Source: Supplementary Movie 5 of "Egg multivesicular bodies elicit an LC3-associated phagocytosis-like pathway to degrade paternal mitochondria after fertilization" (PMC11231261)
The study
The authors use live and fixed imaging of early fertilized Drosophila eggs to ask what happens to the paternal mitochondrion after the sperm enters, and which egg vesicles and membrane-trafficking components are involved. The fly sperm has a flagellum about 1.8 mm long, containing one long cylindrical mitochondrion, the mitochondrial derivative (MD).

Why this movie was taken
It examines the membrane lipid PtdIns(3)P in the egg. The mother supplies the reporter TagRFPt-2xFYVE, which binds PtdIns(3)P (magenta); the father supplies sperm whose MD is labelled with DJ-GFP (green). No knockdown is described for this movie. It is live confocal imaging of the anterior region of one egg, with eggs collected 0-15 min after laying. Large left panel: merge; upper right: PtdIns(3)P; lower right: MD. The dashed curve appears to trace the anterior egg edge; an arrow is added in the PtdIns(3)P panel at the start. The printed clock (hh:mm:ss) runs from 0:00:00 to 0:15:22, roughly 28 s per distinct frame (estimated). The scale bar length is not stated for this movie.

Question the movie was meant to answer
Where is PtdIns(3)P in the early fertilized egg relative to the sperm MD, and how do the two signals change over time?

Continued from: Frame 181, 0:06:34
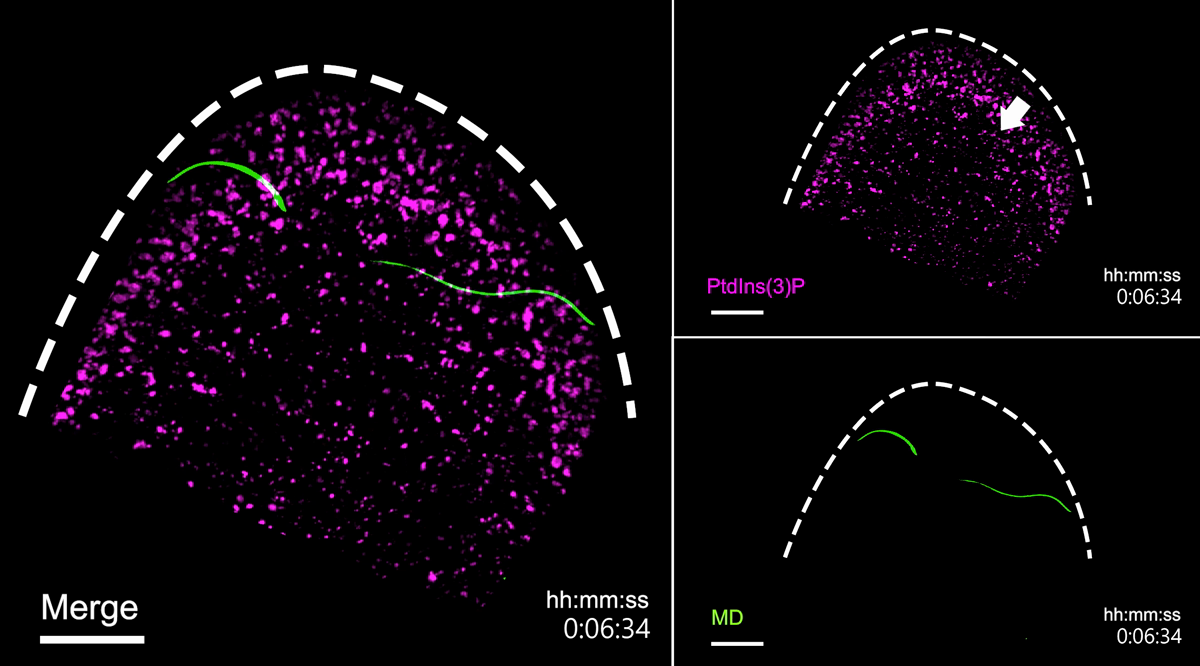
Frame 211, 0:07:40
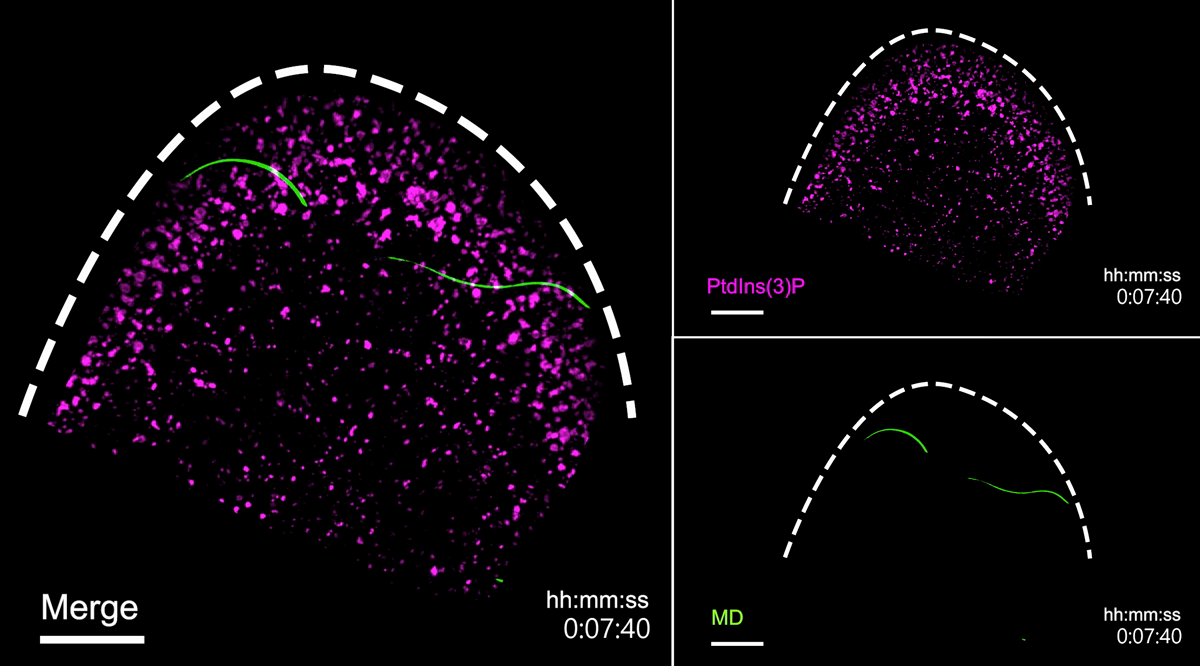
The peripheral stream now carries MD and PtdIns(3)P bodies forward together, but not at the same pace. Near the opposite cortex, the whole arc moves inward, cortical end included, so this looks more like displacement of a visible length than feeding from a fixed end. The inner tip advances several times farther inward than the free bodies beside it. The overlapping PtdIns(3)P shrinks from a short segment to a smaller patch and stays with the bodies rather than the tip, leaving a longer, mostly bare end. A loosely held vesicle may be lagging or leaving, or more uncoated MD may have entered the section. Part of the earlier overlap could also have been vesicles crossing at another depth.

The first stretch flattens as its cortical end is drawn anteriorward, lagging behind the surrounding bodies. It keeps a few small PtdIns(3)P spots without regaining a line, and its DJ-GFP remains continuous. The tiny posterior piece reappears, supporting movement through the section over degradation.

PtdIns(3)P bodies have meanwhile become concentrated beneath the cortex. Those in the deep cytoplasm now cover about a fifth of the area they did at the start, and the large ones there are gone, while the subcortical band is undiminished.

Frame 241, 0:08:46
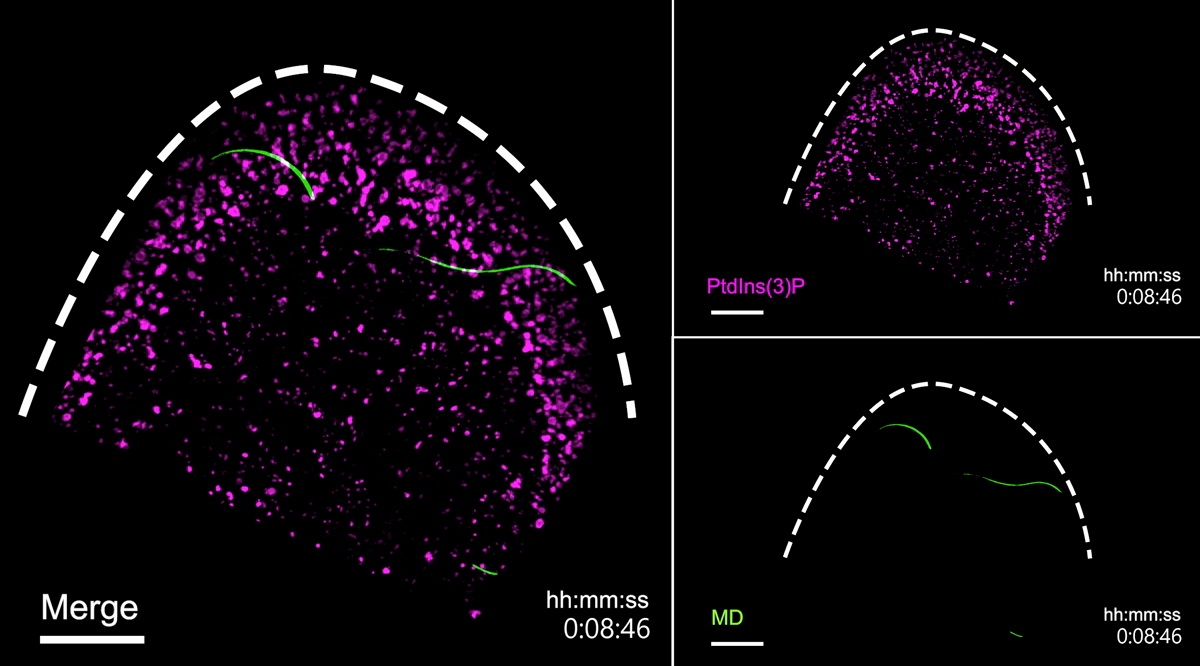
The whole egg shifts once, abruptly, on top of its internal stream. In the second half of this interval every region, deep puncta included, is displaced by the same amount in the same direction, whereas the stream moves the periphery and leaves the interior nearly still. A contraction or cytoplasmic flow would not move all depths equally, so this is displacement of the egg in the field, by its own movement or the mount, and it says nothing about tethering. Just before, both MD stretches appear doubled, as expected if the egg jumped during a scan, and they resolve into smooth cords rather than split ones. The posterior piece lengthens, probably because the shift brings more flagellum into the section.

Once this shift is discounted, the peripheral layer is still streaming anteriorward. PtdIns(3)P remains on the MD: near the opposite cortex, a patch stays partway along the arc, and new overlap appears at the inner tip beside a small body, which could be contact or crossing. The first stretch keeps separated spots, at about the level chance crossings would give. Its faint inner end now shows a gap, but that thin end probably dips out of the section, so a break cannot be concluded.

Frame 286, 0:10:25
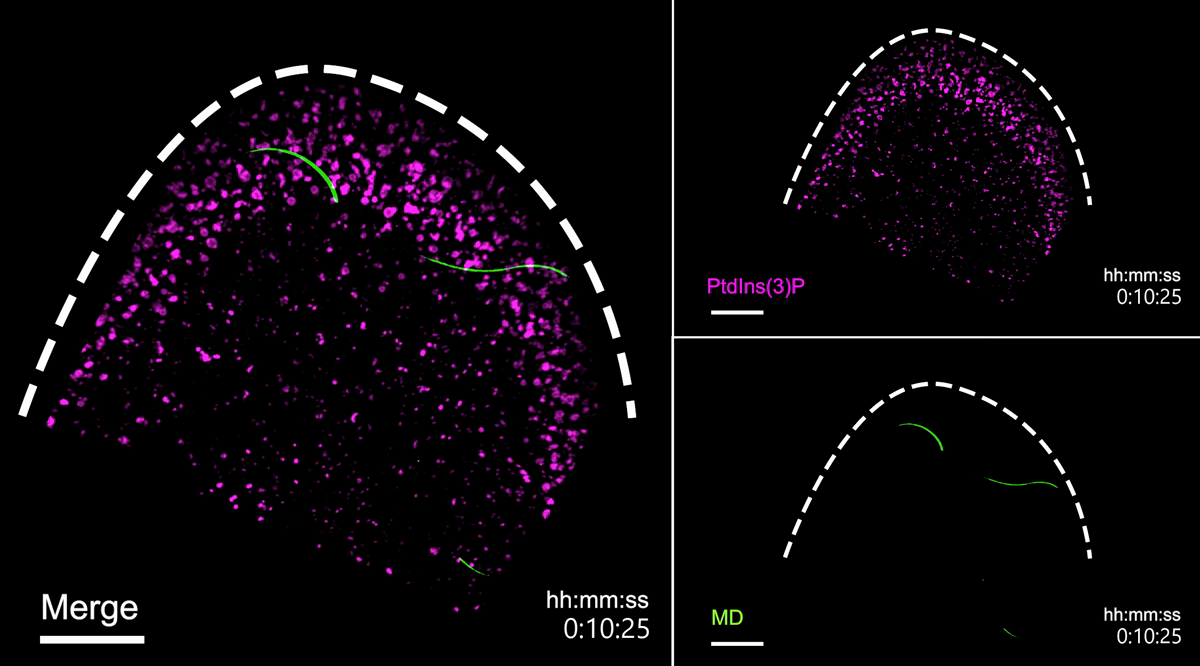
The MD near the opposite cortex loses most of its visible PtdIns(3)P over this interval while remaining a smooth, continuous DJ-GFP-labelled cord. The patch partway along it shrinks in steps and the overlap at its inner tip fades, leaving less overlap than random vesicle crossings would give. The MD moves steadily toward the midline as this happens. Neighbouring bodies move the same way but less far, and the patch lags behind the MD's tip, so the cord is slipping past its vesicles while the anteriorward stream dies down. Vesicles may be detaching or losing their lipid, but a different length in section could also explain the change. Dimming alone is less likely because neighbouring bodies stay bright.

The first stretch keeps only a few small spots. Its faint inner end shortens progressively, as expected if it tilts out of the section, supporting the earlier caution against calling its gap a break.

More of the large PtdIns(3)P bodies now look like rings, consistent with lipid on the limiting membrane of endosomes. Dark centres could already be made out in some of the largest at the start, when most were too bright to show a lumen. Swelling or fusion is therefore not needed; dimming or a slight focus change could simply reveal centres that were already hollow.

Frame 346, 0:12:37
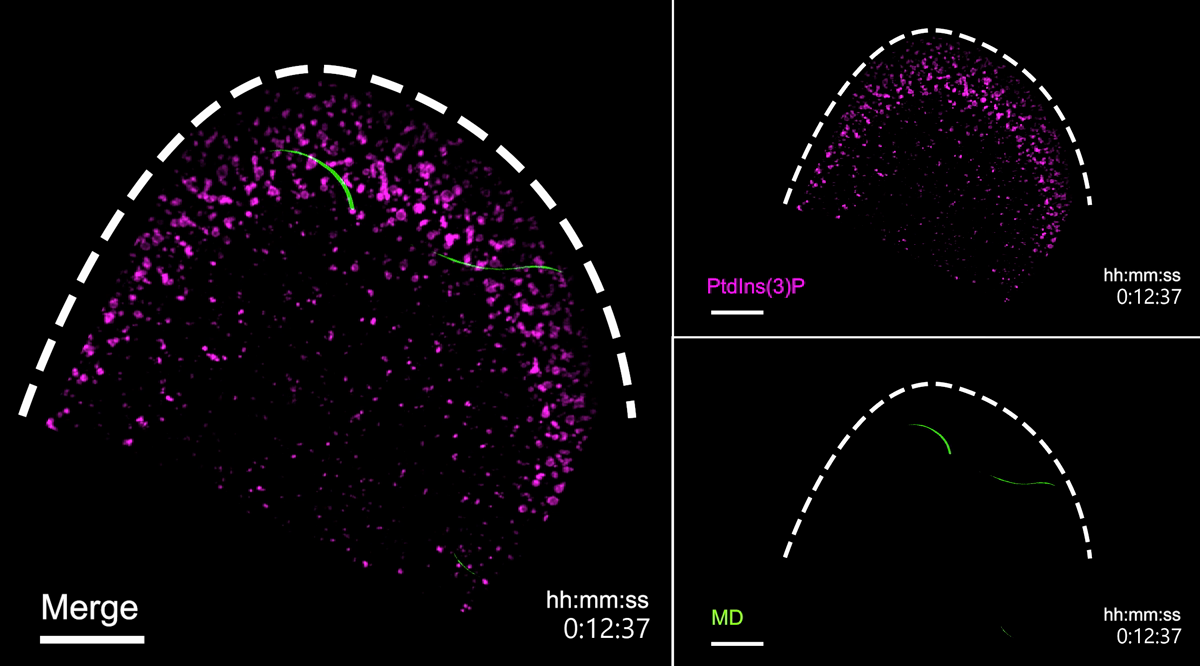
The egg's own stream has almost stopped, and what remains is a slow drift of nearly everything in view. The MD arc near the opposite cortex moves toward the midline by about as much as the PtdIns(3)P cluster beside it. Bodies along the far flank move the same way by a similar amount, and puncta deeper in the egg almost as far. This looks more like slow displacement of the whole egg than local flow, so moving together is weak evidence of tethering here.

The arc remains mainly bare, but a small PtdIns(3)P spot reappears partway along it and its inner tip comes to lie against a small body. The earlier loss of overlap was therefore not final; vesicles may still make brief contacts, or cross at another depth.

The first stretch keeps only isolated spots. It shortens and its DJ-GFP dims, as does the posterior piece, while the arc stays bright. Such local fading fits MD tilting out of the section better than general bleaching or degradation. Many PtdIns(3)P bodies remain ring-like, which suggests hollow endosomes, but their lipid signal has also dimmed somewhat, through bleaching, a focus change or turnover.

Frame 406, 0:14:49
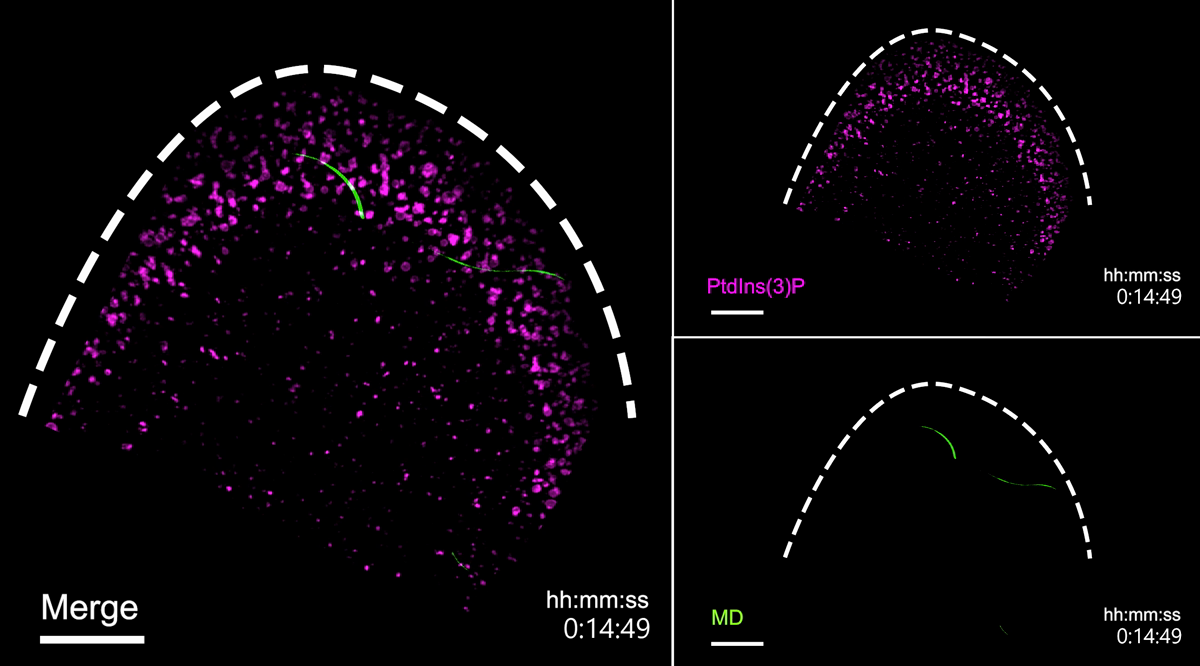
The MD near the opposite cortex again creeps past neighbouring PtdIns(3)P bodies, now slowly, rather than being carried along with them. Its inner tip moves a short way posteriorward and toward the midline, mostly in the first half of the interval, while the elongated PtdIns(3)P cluster beside it stays almost still. The shared drift seen before has therefore eased. The tip now overlaps a small body and lies beside another, and an overlap partway along the inner arc strengthens and persists for over a minute. The more outer overlap also persists, where a larger PtdIns(3)P body lies across the cord and shifts inward with it. A contact lasting through this movement fits loose attachment, but the arc has moved into crowded vesicles, so crossings at different depths remain plausible.

The arc shortens at its outer end, and the first stretch dims further, especially at its inner end, with almost no PtdIns(3)P left on it. Tilting out of the section still explains this best, with some bleaching possible. Neither cord clearly fragments, so the PtdIns(3)P coat has dwindled without visible MD breakdown. Ring-like PtdIns(3)P bodies persist, supporting hollow endosomes.

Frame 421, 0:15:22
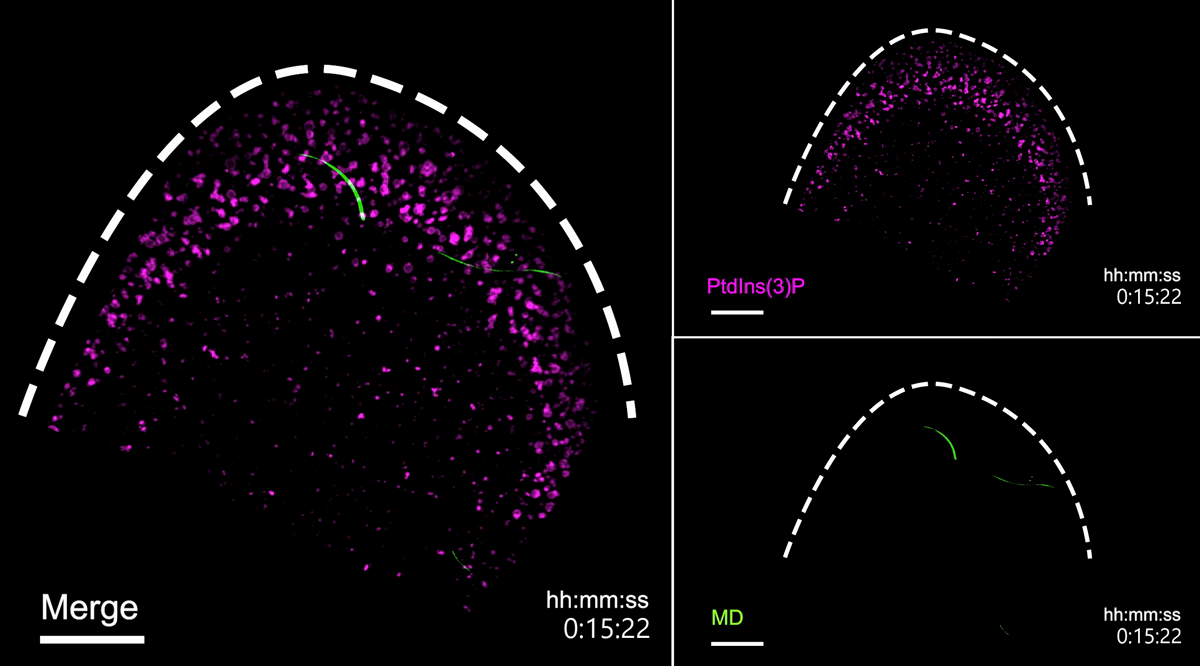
The MD near the opposite cortex has almost stopped moving, but its PtdIns(3)P contacts are still changing. The patch partway along its inner arc is replaced by two smaller spots, the overlap at the tip becomes stronger and the outer spot persists. With the cord and neighbouring cluster nearly still, vesicles probably shifted along or over the MD, or one patch split. A slight focus change could look similar. The brighter body beside the tip edges away, so proximity alone again did not mean docking.

The first stretch is a thin, faint cord with little PtdIns(3)P, and its middle dims in places almost to background. A cord grazing the edge of the section would look like this, so a break cannot be concluded. Two tiny DJ-GFP dots appear just anterior to its cortical part. They are barely larger than image noise and are seen at this one time only, so they are not evidence that fragments have been shed.

Over 15 minutes, then, PtdIns(3)P went from a near-continuous line on the first stretch to sparse, shifting spots, while the MD showed no clear breakup. Its elimination is not completed within this movie.

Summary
The egg supplies PtdIns(3)P-bearing membranes, probably mostly endosomes, that meet the long paternal MD soon after fertilization. At 0:00:00, PtdIns(3)P covers about 60% of the lateral MD stretch, four times what crossing vesicles would give, and follows it as it moves through nearly still cytoplasm. Coverage falls to about 40% by 0:01:05-0:02:11, 14% by 0:04:55 and chance level by about 0:06-0:07. A second stretch near the opposite cortex carries only patches whose total rarely exceeds chance, although some move with the MD farther than neighbouring bodies do (0:02:44-0:06:34). From about 0:02:44 to 0:09:30 the egg's peripheral layer streams anteriorward while its interior stays nearly still or drifts slightly posteriorward. The MD is partly carried by this stream and partly slips through it. Between 0:08:13 and 0:08:46 the whole egg shifts once. By 0:10:25 the stream has nearly ended and the second stretch is mostly bare, with a few overlaps again by 0:15:22. Meanwhile PtdIns(3)P bodies leave the deep cytoplasm and remain in a subcortical band. The MD stays cord-like; fading of the first stretch probably reflects tilt out of the section, with some bleaching late on. Elimination is not completed here.

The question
The movie answers this partly. PtdIns(3)P is on many compartments throughout the imaged cytoplasm and also along the MD, most clearly at 0:00:00, where the reporter alone draws the MD's line. Shared movement at 0:00:33, before the stream begins, supports attachment; later joint movement counts only where patches outrun their neighbours. The coat on the first stretch is lost over about six minutes, while DJ-GFP stays continuous and peripheral bodies keep their number and brightness, so bleaching does not explain the loss. The coat therefore dwindles before any clear MD breakup. One section of a moving flagellum cannot show whether the same length lost its lipid, whether the coat was an envelope or docked vesicles, or whether PtdIns(3)P is needed for elimination.

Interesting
First, PtdIns(3)P bodies cover about 9% of the deep cytoplasm at 0:00:00, 2% by 0:07:40 and under 1% by 0:15:22, while the subcortical band holds at about 12% until about 0:11 and thins later. Rubicon-labelled vesicles in another egg of the same study (Movie 2) clear from the core in the same way, so focus drift is unlikely to be the whole cause. I am fairly confident the egg sorts these bodies outward, but not how. Whole-depth imaging with yolk and cortex markers, with and without cytoskeletal inhibitors, would test this.

Second, the anteriorward peripheral stream accompanies much of this sorting and may drive it. In later embryos, cortical contraction toward the middle drives inner cytoplasm toward the poles at cycles 4-6 (PMC10645513); here the movement is earlier and the periphery, not the interior, runs toward the anterior pole. I am confident of the stream, unsure of its driver. Myosin or microtubule disruption, with vesicles tracked in 3D, would separate cortical pulling from other causes.

Third, the MD moves before the stream starts (0:00:00-0:02:11), and later lags behind or outruns neighbouring vesicles. It may be relaxing elastically or sliding through the section; photobleached landmarks on the MD could tell.

Ring-like bodies become commoner from about 0:06, but some of the largest already show dark centres at 0:00:00, so swelling or fusion is not established.

